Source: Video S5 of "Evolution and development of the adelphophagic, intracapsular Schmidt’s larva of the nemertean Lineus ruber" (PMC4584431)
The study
The authors describe the development of the ribbon worm Lineus ruber, from egg to juvenile, using live observation, confocal microscopy of fixed embryos and gene expression. The embryos develop inside egg capsules packed in a jelly egg mass.

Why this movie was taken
It is part of the basic description of development, at the hatching stage. It shows live, untreated juveniles that have left the egg mass. The parents were collected near Bergen, Norway, and the egg masses were kept in filtered seawater at 14 °C; hatching is often about 40 days after laying. There is no stain or fluorescent marker: the animals appear pale on a dark background, with their natural colour. Single panel; the first and last frames differ in magnification, and the last is very dark, probably a fade-out. No clock or scale bar is visible in these two frames, and the microscope, frame interval and playback speed are not stated for this movie.

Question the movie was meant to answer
What do the juveniles look like at hatching, and how do they behave?

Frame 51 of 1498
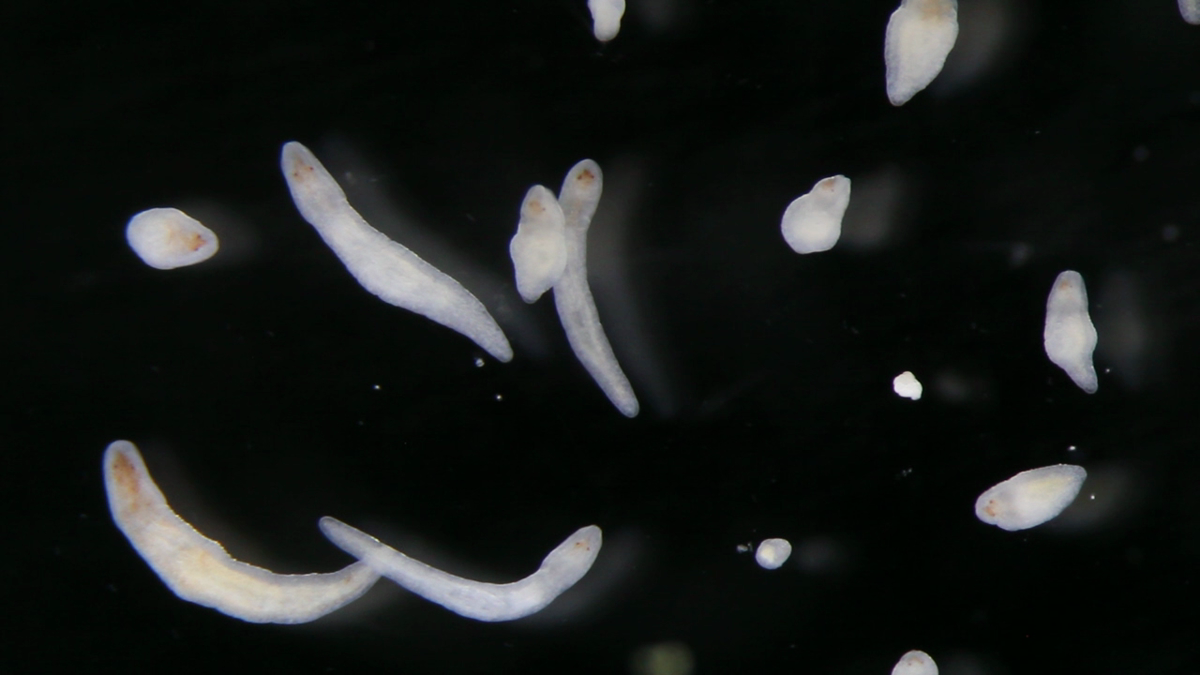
These are newly hatched juveniles of the ribbon worm *Lineus ruber*, with no label, so pale tissue scatters light and natural pigment marks the head. Earlier work shows that each juvenile forms inside its capsule from separate imaginal discs, some paired (cephalic and trunk) and some single (proboscis and pharynx), within a Schmidt's larva that can feed on its siblings [PMC5104510]. The hatchling therefore probably leaves with a gut already provisioned. In nemerteans, a ciliated, mucus-secreting epidermis drives gliding, while circular and longitudinal muscles squeeze against fluid and soft tissue to lengthen, shorten and bend the body. The brain and sense organs lie in the head, and an eversible proboscis is housed dorsally. The movie asks what this body looks like and can do once free.

The juveniles already have a clear head-to-tail axis: reddish-brown pigment, probably including eyespots, sits near one end, and a slight neck sets off the head in several animals. Some worms are long, slender and curved, with tapered tails; others are short and pear-shaped, with a dense, opaque trunk. Differing muscle contraction probably explains much of this range, though unequal sibling feeding could also make true size differences. The opaque midbody is probably gut holding ingested embryos or yolk. Two tiny pale bodies may be stunted embryos or debris. Gliding and shape change cannot yet be judged.

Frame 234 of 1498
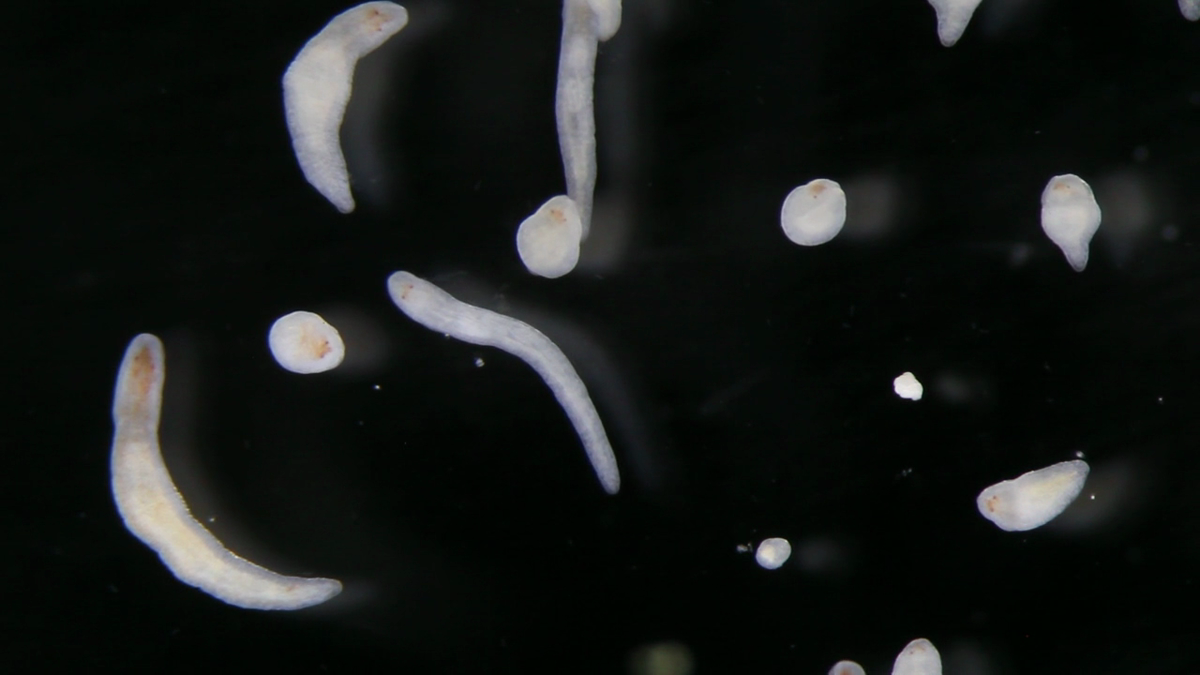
The juveniles now show that they hatch able to crawl and steer, probably by gliding on beating epidermal cilia while muscle sets the body's shape and direction. The slender worm that was lying across its larger neighbour turns its head through a wide arc and covers roughly a body length. Its trunk and tail follow the curve, and no squeezing wave passes along it, which fits cilia better than peristalsis; the cilia themselves are not resolved.

The worm above glides headfirst while becoming shorter and stouter, then bends its front end sideways. Its withdrawing trunk uncovers a faint strand whose far end already lay beside it at the start, so this may be mucus from this worm or older material on the dish. Two small juveniles round up almost into balls, and another draws its trunk into a bulb with a narrow tail. This supports muscle contraction as a major source of the shape range, although an end-on view could add to the roundness. Activity varies: the large pigmented worm advances more slowly, one small juvenile barely shifts, and the two tiny bodies stay inert.

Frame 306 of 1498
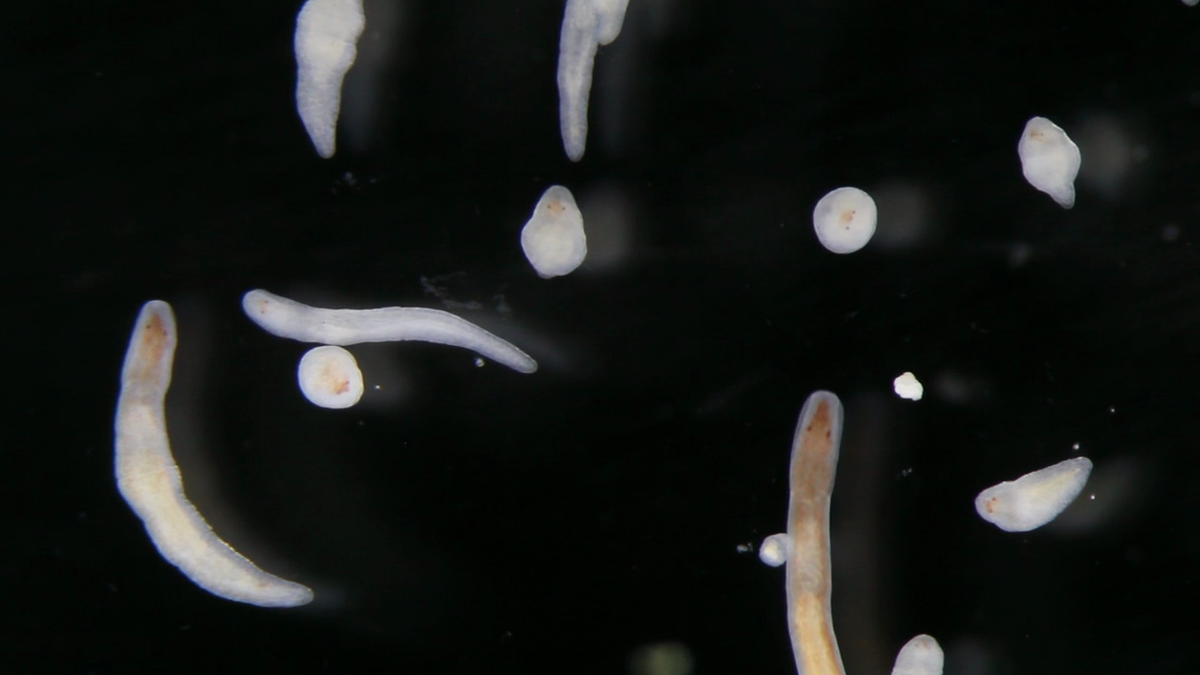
The juveniles keep gliding and steering around obstacles. A large worm with a strongly pigmented head and paired dark eyespots enters headfirst, its head veers into one of the tiny pale bodies, then swings the other way, and its trunk slides past. This could be a touch or chemical response by the head, but one encounter cannot exclude passive deflection. The worm does not swallow the body, which ends almost where it began, still inert.

The slender worm straightens and glides past a rounded sibling. The faint strands beside its path were there before it arrived and do not move as it passes, so they are not its own trail and probably are old mucus or debris. The worm leaving above develops bulges and constrictions along its flanks, so local muscle contraction accompanies movement in some animals.

The juvenile beside the departing tail extends a narrower head with paired reddish spots, probably eyespots, showing that rounding is reversible. In another round juvenile the pigment moves from the rim to the centre of the disc, so its roundness probably owes more to an end-on view than I suggested.

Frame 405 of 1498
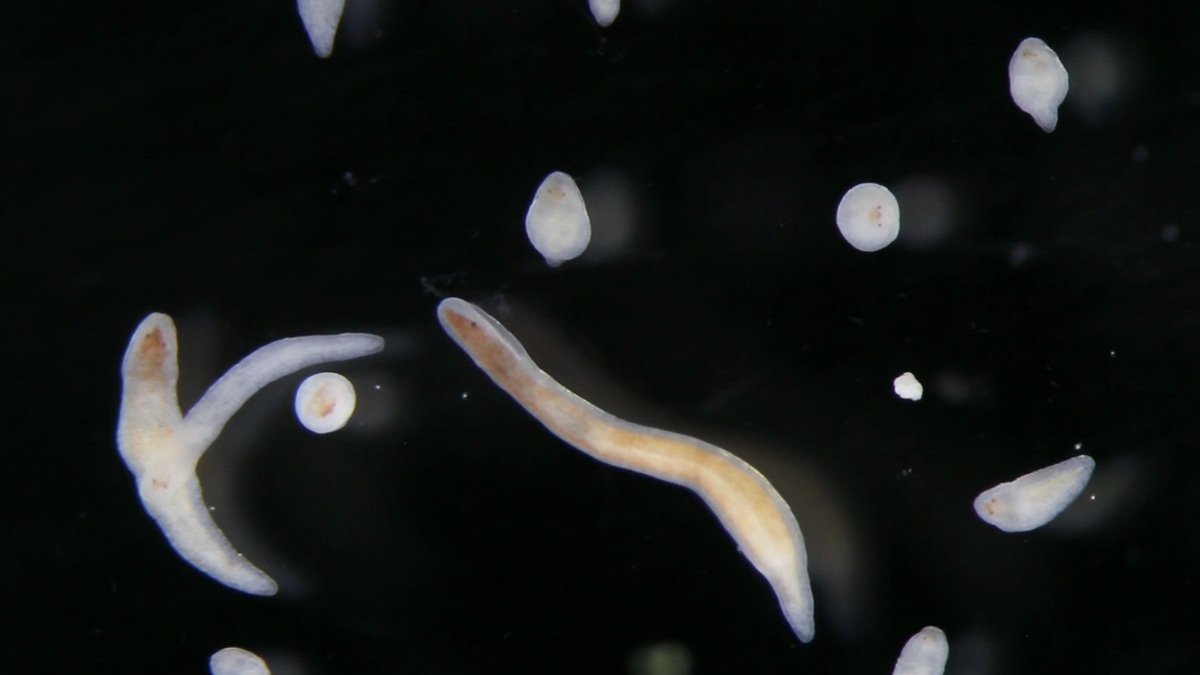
The juveniles combine steady gliding with muscular reactions. The slender worm curves around its rounded sibling and meets the flank of the large worm beyond, then lays its head, marked by reddish spots, across that trunk. The touched worm had been extending forward; after contact it draws its head back and its front half thickens. This is probably longitudinal muscle contracting in response to touch, though one encounter cannot exclude spontaneous shortening.

The strongly pigmented worm swings its head widely to one side, back, then partly out again, while its trunk follows in an S-curve. Brief blurring suggests it lifted its head, probably to sample its surroundings. A pale line beside the paired eyespots may be a cephalic slit, a sensory groove in *Lineus*. Its yellowish trunk is probably a well-filled gut, and its bulk beside the barely moving small siblings argues for true size differences, perhaps from unequal feeding. The tiny body disappears at its flank, probably covered by the trunk.

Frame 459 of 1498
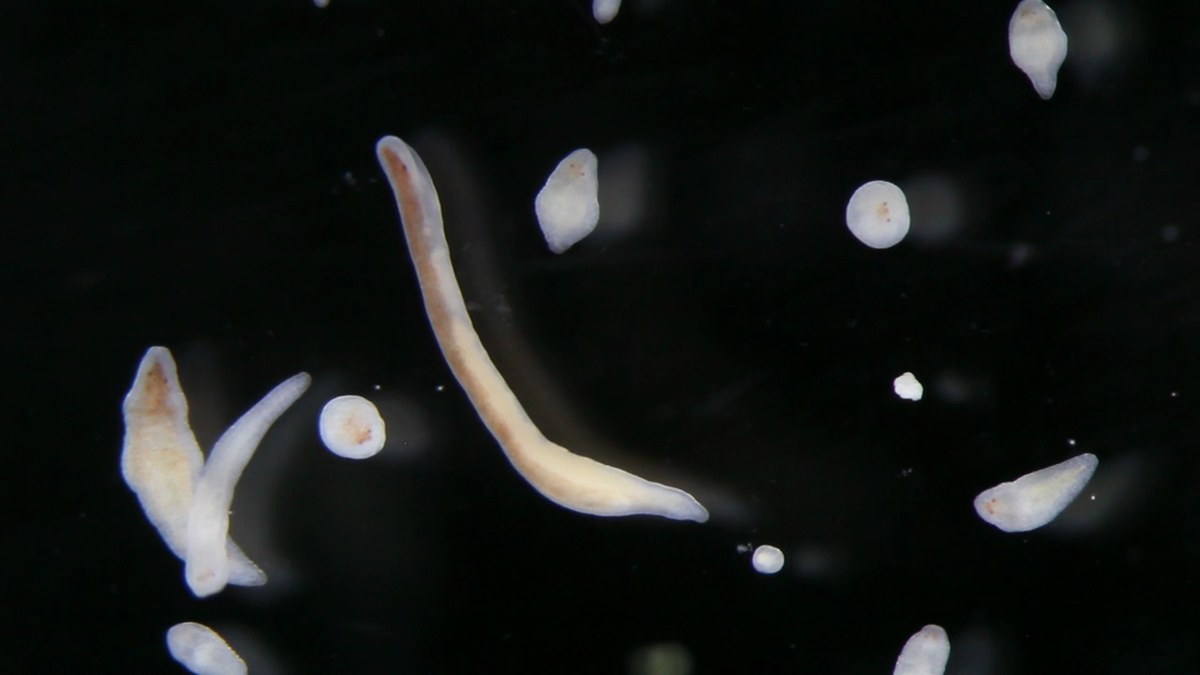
The strongly pigmented juvenile glides on headfirst and rolls about its long axis. Its brown colour shifts from across the trunk to a narrow band along one edge while a cream surface turns into view. This suggests the colour lies mainly in the dorsal body wall, so my earlier reading of the yellowish trunk as gut contents was too simple; the cream mass may be gut seen from the side or below. Obliquely arranged or unequal muscle contraction probably twists the body while cilia provide thrust.

As its tail passes, the tiny round body reappears intact, confirming it was hidden beneath the worm. It and the wisp beside it lie almost where they lay before the worm arrived, so a large worm can slide right over a small object with hardly any displacement, as expected of smooth gliding on cilia and mucus.

The slender worm slides its head over its neighbour's trunk and past the far edge, without visible proboscis use or attack. The neighbour keeps shortening and broadening, its flanks becoming scalloped, consistent with sustained longitudinal contraction during contact. A small pear-shaped juvenile narrows its front end but travels little.

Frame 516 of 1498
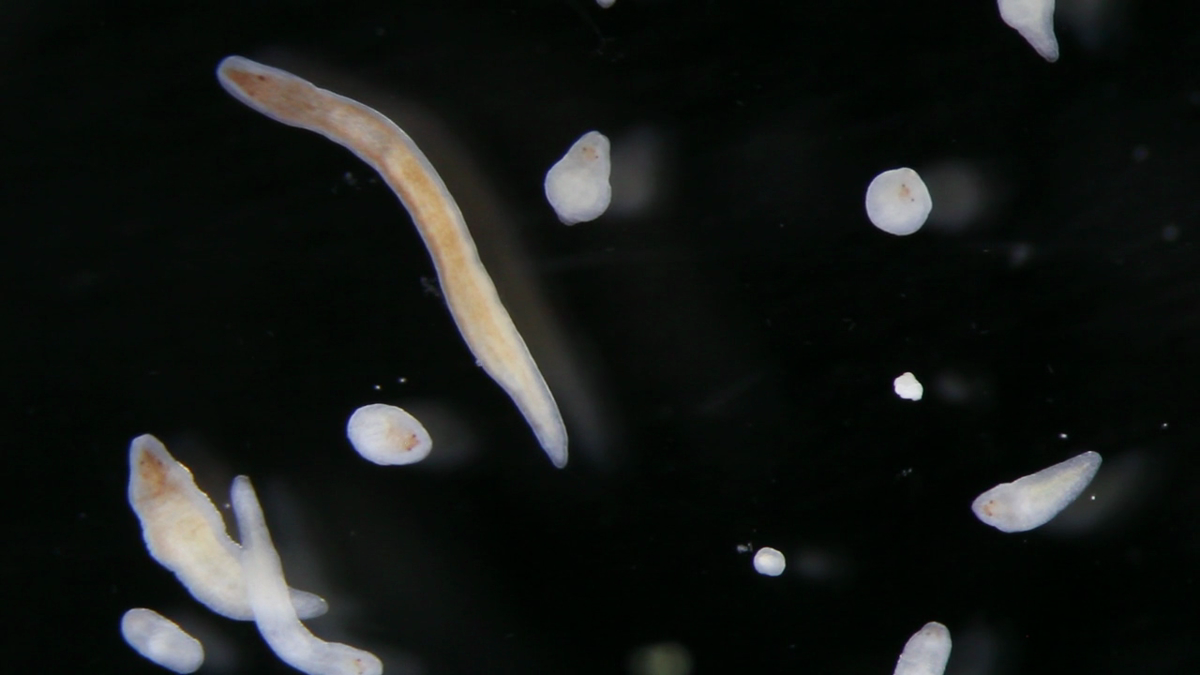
The strongly pigmented juvenile untwists from head to tail as it glides. Its brown surface comes back across the head first while the rear trunk still carries it along one edge, then the roll passes backward until the worm lies flat along its length. Such a travelling twist supports dorsal pigment and suggests that body-wall muscle turns the head, with the trunk following along the path under probable ciliary thrust.

The slender worm bends its head aside and slides off across its neighbour's tail. The neighbour stays short and scalloped, and its head and tail both shift tailward. It may be backing away, by muscle or reversed cilia, but its sibling could also be dragging it.

The round juvenile beside them becomes oval, its reddish spots near the leading end as it shifts that way. It is probably tipping from an end-on posture into headfirst gliding, perhaps with some lengthening. The two tiny bodies stay inert.

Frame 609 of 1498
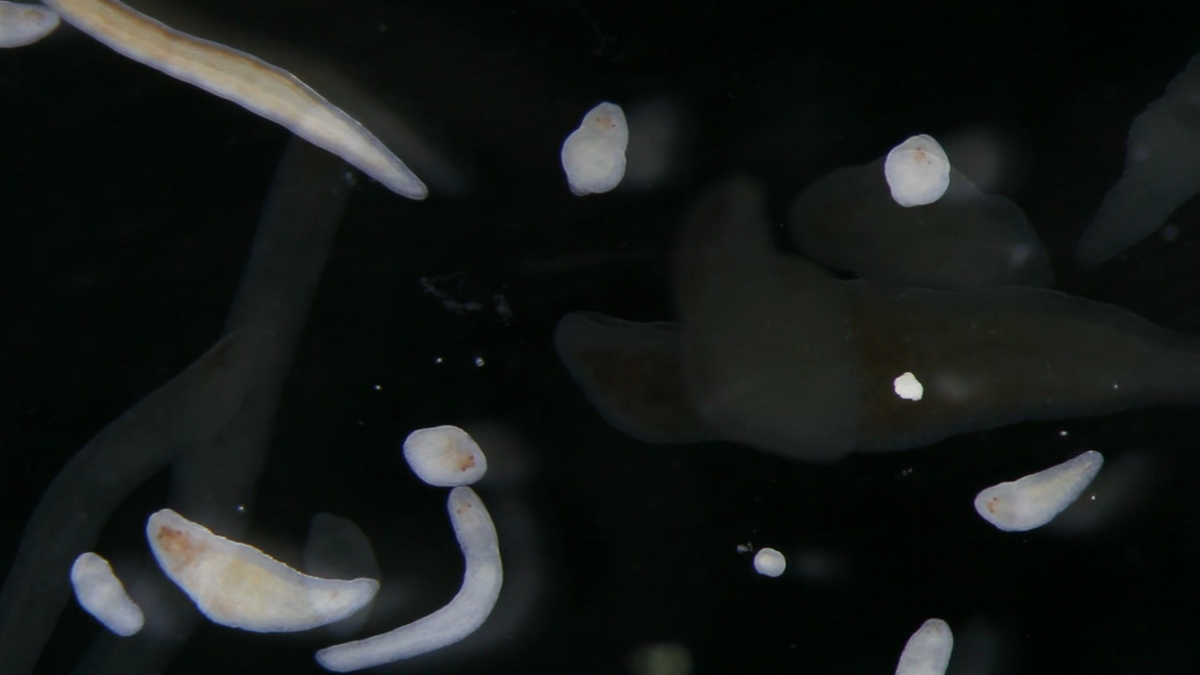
The slender juvenile ends its contact by gliding away headfirst. It turns its head through roughly a right angle, and the trunk follows the bend until the tail slips off its neighbour. Its head, with reddish spots, then reaches the oval sibling, where any response is still unclear. The neighbour shifts tailward mainly while the trunk slides over it, then slows, which favours dragging over active retreat. It remains short and thick, now arched, so its muscles probably stay contracted.

The oval sibling creeps with its spots foremost and remains oval. This supports headfirst gliding, but it also suggests a stubby body, not just an end-on view. In the round juvenile, the pigment shifts toward the rim as it slowly tips and moves.

The strongly pigmented worm rolls again as it leaves, its brown colour narrowing to a stripe. Its tail uncovers the same faint strands that lay there before it came, still undisturbed, so it too glides over loose material without dragging it along. The faint large bodies belong to a cross-fade, not new arrivals.

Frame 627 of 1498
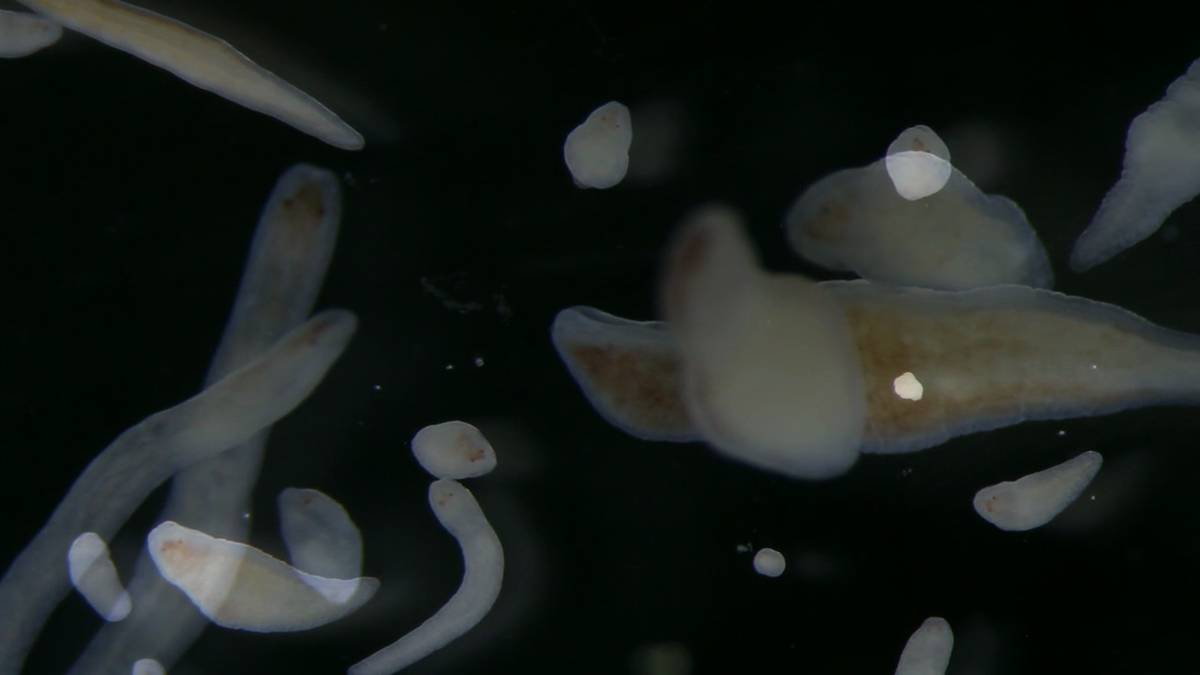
The juveniles keep gliding and bending as a second group fades in, so overlaps between the two groups are not contacts, and the apparently larger bodies may only reflect a different magnification. In the first group, the slender worm bends its head away from the oval sibling's spotted end, putting an S-curve in its body while its tail follows. The oval juvenile creeps on slightly, spots foremost, and shows no clear recoil, unlike the larger neighbour.

In the new group, a slender worm glides headfirst across another's trunk. The crossed worm draws its pigmented head back a little, probably by longitudinal contraction, though touch need not be the trigger. A pear-shaped juvenile lies over a large worm and lowers its blurred, probably raised head as its broad trunk shifts the same way. The worm beneath scarcely moves; its brown pigment lies in lengthwise bands within a pale margin, consistent with body-wall pigment. The bright body over it is the inert one from the first group, not gut contents.

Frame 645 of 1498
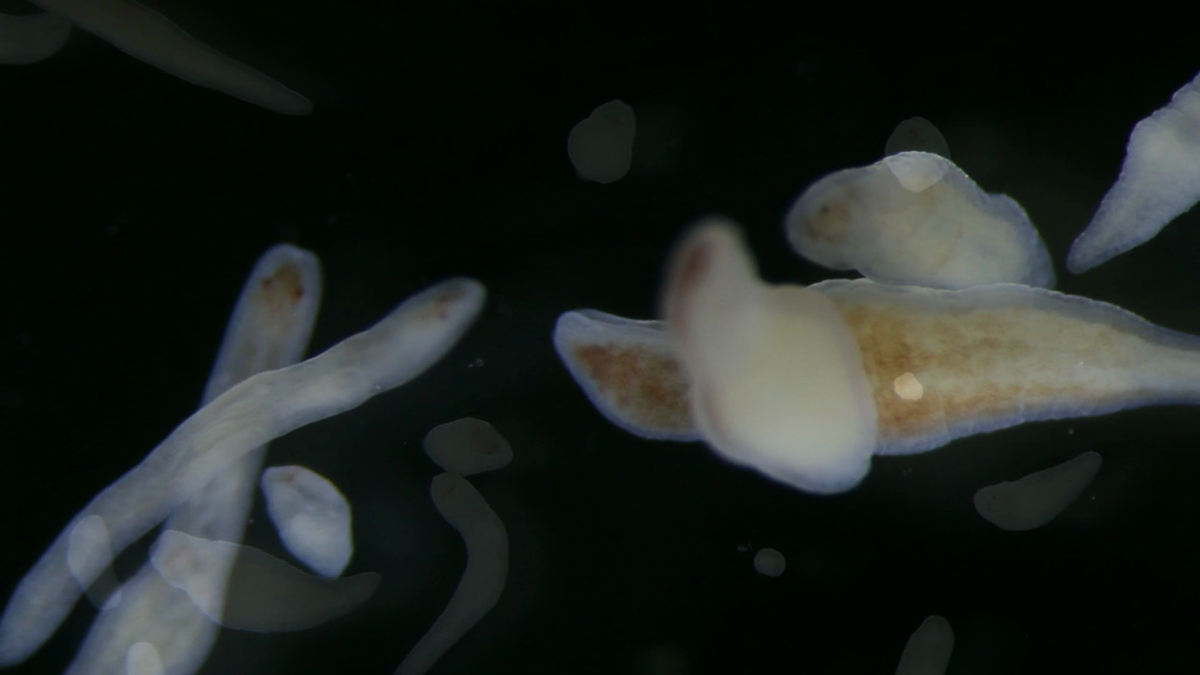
The crossed juvenile keeps pulling its head back along its own axis, by about one body width, as its slender neighbour glides over it. This is more than the small withdrawal I noted before. The movement is smooth rather than a sudden twitch, so it probably combines slow longitudinal muscle contraction with backing; with the tail out of view, the two cannot be separated. Contact is a plausible trigger, but the neighbour's rearward-beating cilia could also push it back. Dark points flank its brown head patch, probably paired eyespots.

The slender worm advances headfirst without pausing, its tail now in view and its flanks gently undulating, which suggests local muscle contraction added to ciliary thrust. The small oval juvenile beside them creeps a short way, reddish spots foremost. The pear-shaped juvenile slides slightly across the large worm, which still does not respond, and the scalloped juvenile alongside stays in place. Contact therefore does not always cause withdrawal.

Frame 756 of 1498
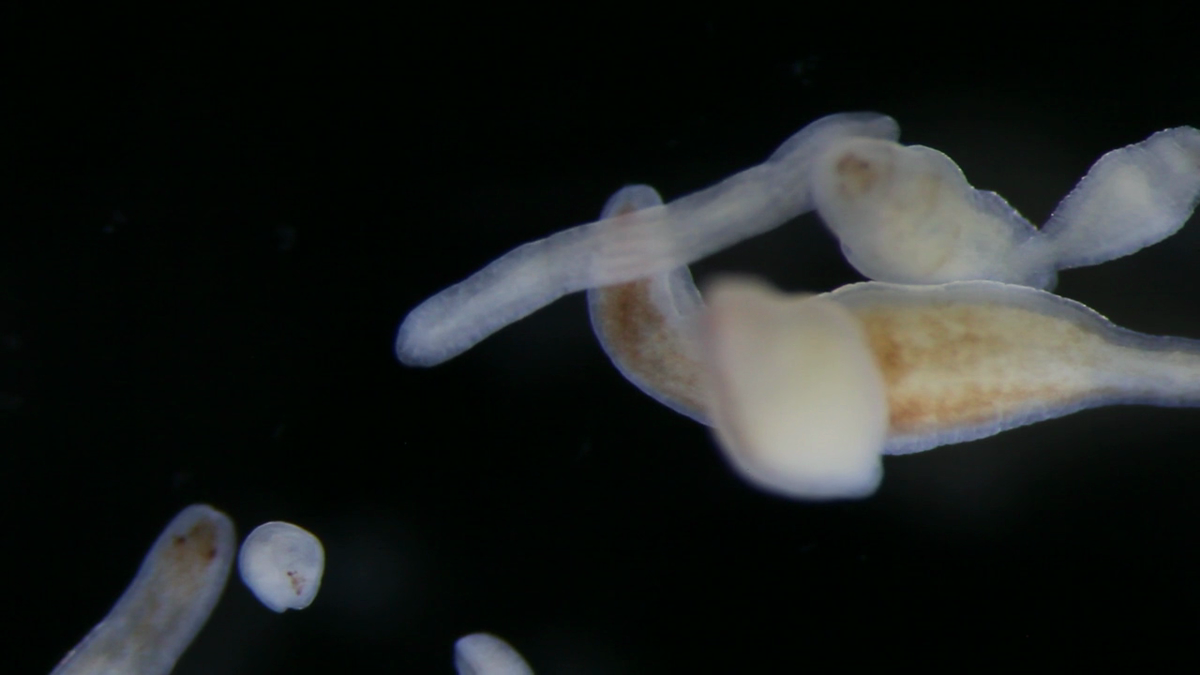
The crossed juvenile backs away actively, because its spotted head keeps retreating along its own axis after the slender worm's tail has slipped off, slowing only near the end. This weakens my idea that the neighbour's cilia were pushing it. The retreat now spans several body widths, so it probably uses reversed ciliary beating or muscle, though its tail remains out of view.

The slender worm glides headfirst onto the large worm's head and meets the pear-shaped juvenile. It then flicks its own head clear, by more than a body width within about six frames and several times faster than its glide, so body-wall muscle must bend the head; contact may have prompted it. Gliding resumes, and the head passes beneath the scalloped sibling's head, which stays nearly in place. The large worm, which I had called unresponsive, bends its head sharply, and its pigmented tip emerges beyond the slender trunk. Touch may have triggered this steering. The pear-shaped juvenile starts lowering its raised head before contact, then tucks it in, so touch cannot explain all of that contraction.

The small oval juvenile tips into a disc, its reddish spots crossing its face, again showing the effect of viewing end-on.

